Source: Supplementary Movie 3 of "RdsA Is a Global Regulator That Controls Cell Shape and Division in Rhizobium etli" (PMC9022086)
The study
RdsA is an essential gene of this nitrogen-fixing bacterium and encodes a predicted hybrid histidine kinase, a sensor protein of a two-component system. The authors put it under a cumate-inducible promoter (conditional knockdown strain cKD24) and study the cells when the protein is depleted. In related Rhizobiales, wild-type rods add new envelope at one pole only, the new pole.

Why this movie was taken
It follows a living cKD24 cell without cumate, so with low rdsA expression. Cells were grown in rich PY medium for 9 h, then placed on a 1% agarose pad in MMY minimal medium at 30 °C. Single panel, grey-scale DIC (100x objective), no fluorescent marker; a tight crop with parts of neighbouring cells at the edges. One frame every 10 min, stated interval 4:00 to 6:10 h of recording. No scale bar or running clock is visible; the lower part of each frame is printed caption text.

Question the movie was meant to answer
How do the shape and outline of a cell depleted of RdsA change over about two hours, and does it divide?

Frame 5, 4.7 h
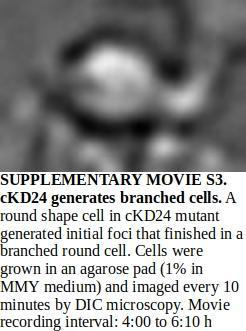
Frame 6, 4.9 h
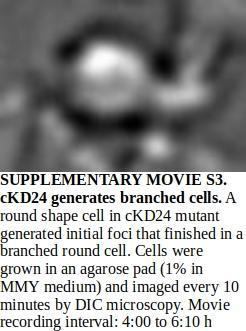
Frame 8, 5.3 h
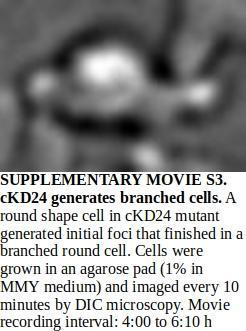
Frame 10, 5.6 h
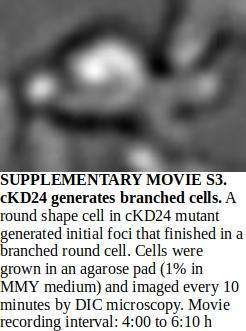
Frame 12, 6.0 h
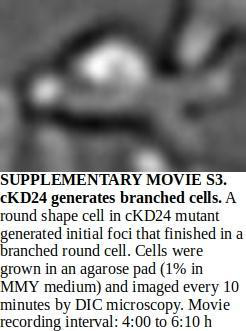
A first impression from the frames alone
The second limb may regrow from the place where the outer lobe came away. Seen: at 4.5 h the outer lobe parts from the arm, leaving a faint grey bridge. From 4.7 h the dark rim under the cell has a grey break below the neck, between the body's rim and a separate dark spot. From 5.4 h the second limb becomes clear in this break, with the dark spot as its crotch. The limb may therefore have started well before it became obvious, at or near the lost contact. Established: in Rhizobiales, division creates new poles at the septum, and these become the growing ends. Inference: if the lobe was a bud, its severance could leave a new-pole identity on the stump that starts a limb beside the existing tip. Division-like pinching would then be a source of branching, not an alternative to it. No septum is resolved, and the break could be a focus effect or the touching edge of a neighbour.

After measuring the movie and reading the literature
Second branch appears where a lobe moved away
In one misshapen Rhizobium cell, a second arm becomes measurable about 40-50 minutes after a small outer lobe parts from it and at the same spot, but the images cannot show whether the lobe was really part of that cell or whether its loss caused the arm.

The tests that matter cannot be run first: there is no membrane stain, septum marker, pole marker or population count. The one substitute that could be run came out against the idea. The lobe and arm look joined in frame 3 (saddle 137), but the arm also merges with the body at its upper right in frames 6-7 (135-137) and later parts from it. Joined brightness in this blurred DIC therefore does not prove that the lobe belonged to the cell.

What is seen, in one cell, is this. A beaded extension points down and right. Between frames 3 and 4 its outer lobe parts, leaving a short bright stump. The stump lengthens rightwards as the first arm. From frame 8-9, 40-50 min after separation, a second limb becomes measurable and extends down and right. Its base agrees within about 0-12 pixels with the place where the bridge broke, on an outline 454 pixels long. The position claim holds; it was chosen after the fact and is not a statistical test.

Two details of the first reading fail. The grey break in frames 4-7 is darker than background at y=124 and is a gap between dark rims, not an early limb. The early dark spot lies in the limb's path and is replaced by a second spot that becomes the crotch. Fading of the arm suggests focus may add to the limb's sudden appearance.

The favoured explanation, at about 45%, is ordinary rhizobial biology: division makes a new pole, and new poles grow. Movie 4 offers one parallel, a round cell that sheds a rod and puts out a limb on the same face 30-40 min later, with the cleft placed by eye. Against it, Movie 2 has a cleft by frame 15 but no visible outgrowth until about frame 49, and that late one is not clear in the measurement. A bright lobe also appears at the left end of the Movie 3 cell with no separation measured there. In Figure 2 another branched cell forks at the body-tail junction without losing its tail. Pole splitting without any scar, and a neighbour that slid away, each remain at about 25%.

The paper reports branching, calls the poles ectopic and finds no pattern in their position. Division-site poles that split into branches are already described for Agrobacterium popZ depletion. What is left as new is one possible instance in a round RdsA-depleted cell; cause and mechanism are untested.

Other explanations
1. Splitting of the arm's growth pole, independent of the lobe (about 25%). For: Y shape with both tips growing; known in popZ mutants; in the one Figure 2 round-branch cell the fork forms at the body-tail junction while the tail stays attached. Against: timing and position at the gap.
2. The lobe was a neighbour's pole that touched and slid away, so there is no scar (about 25%). For: merged profiles also occur with the upper neighbour; the lobe is elongated towards cells below in frame 3 and its far side is outside the crop. Against: nearly continuous beads in frame 2 and a bridge well above background in frame 3.
3. The limb already existed out of focus, or is a neighbour's edge (about 5%). For: apparent jump in length between frames 8 and 9, fading of the arm tip. Against: ordered extension in frames 10-13.

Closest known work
Nearest: PMC5686542 (opened), Agrobacterium popZ depletion: 'After cell division, new growth poles are established in sibling cells at division sites; these growth poles were unstable, however, and often split into two growth poles'. Same: division-site pole, then branching. Differs: gene, rod-shaped cells. Left as new: only a possible single instance in a round RdsA-depleted R. etli cell.
PMC7327166 (opened): its introduction cites Agrobacterium cells depleted of FtsZ/FtsA/FtsW that 'produce branches originating from the septal site' (original not opened). Same: septal site as source. Differs: division is blocked there.
PMC7822825 (opened): new-pole growth and its inversion in S. meliloti; no scar-linked branching in passages read.
PMC4907119 (PodJ): not available; known only through citation.

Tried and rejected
Early limb start at 4.7 h: rejected. Dark spot as crotch from the start: rejected. Joined brightness as proof of one cell: rejected by the neighbour control. Movie 2 as a repeat: withdrawn; mean brightness above its cleft in frames 49-53 (1.2 to 9.7) does not exceed frames 38-48 (6.4 to 14.0), and only the maximum rises (22, 26 and 39 in frames 51-53 against at most 20.5 before). My earlier guess of a 30% chance coincidence: withdrawn, it was not measured. Drift: excluded by two registrations. Repeated frames: none identical. Automatic round-cell centroid in Movie 4: unreliable as contrast inverts.

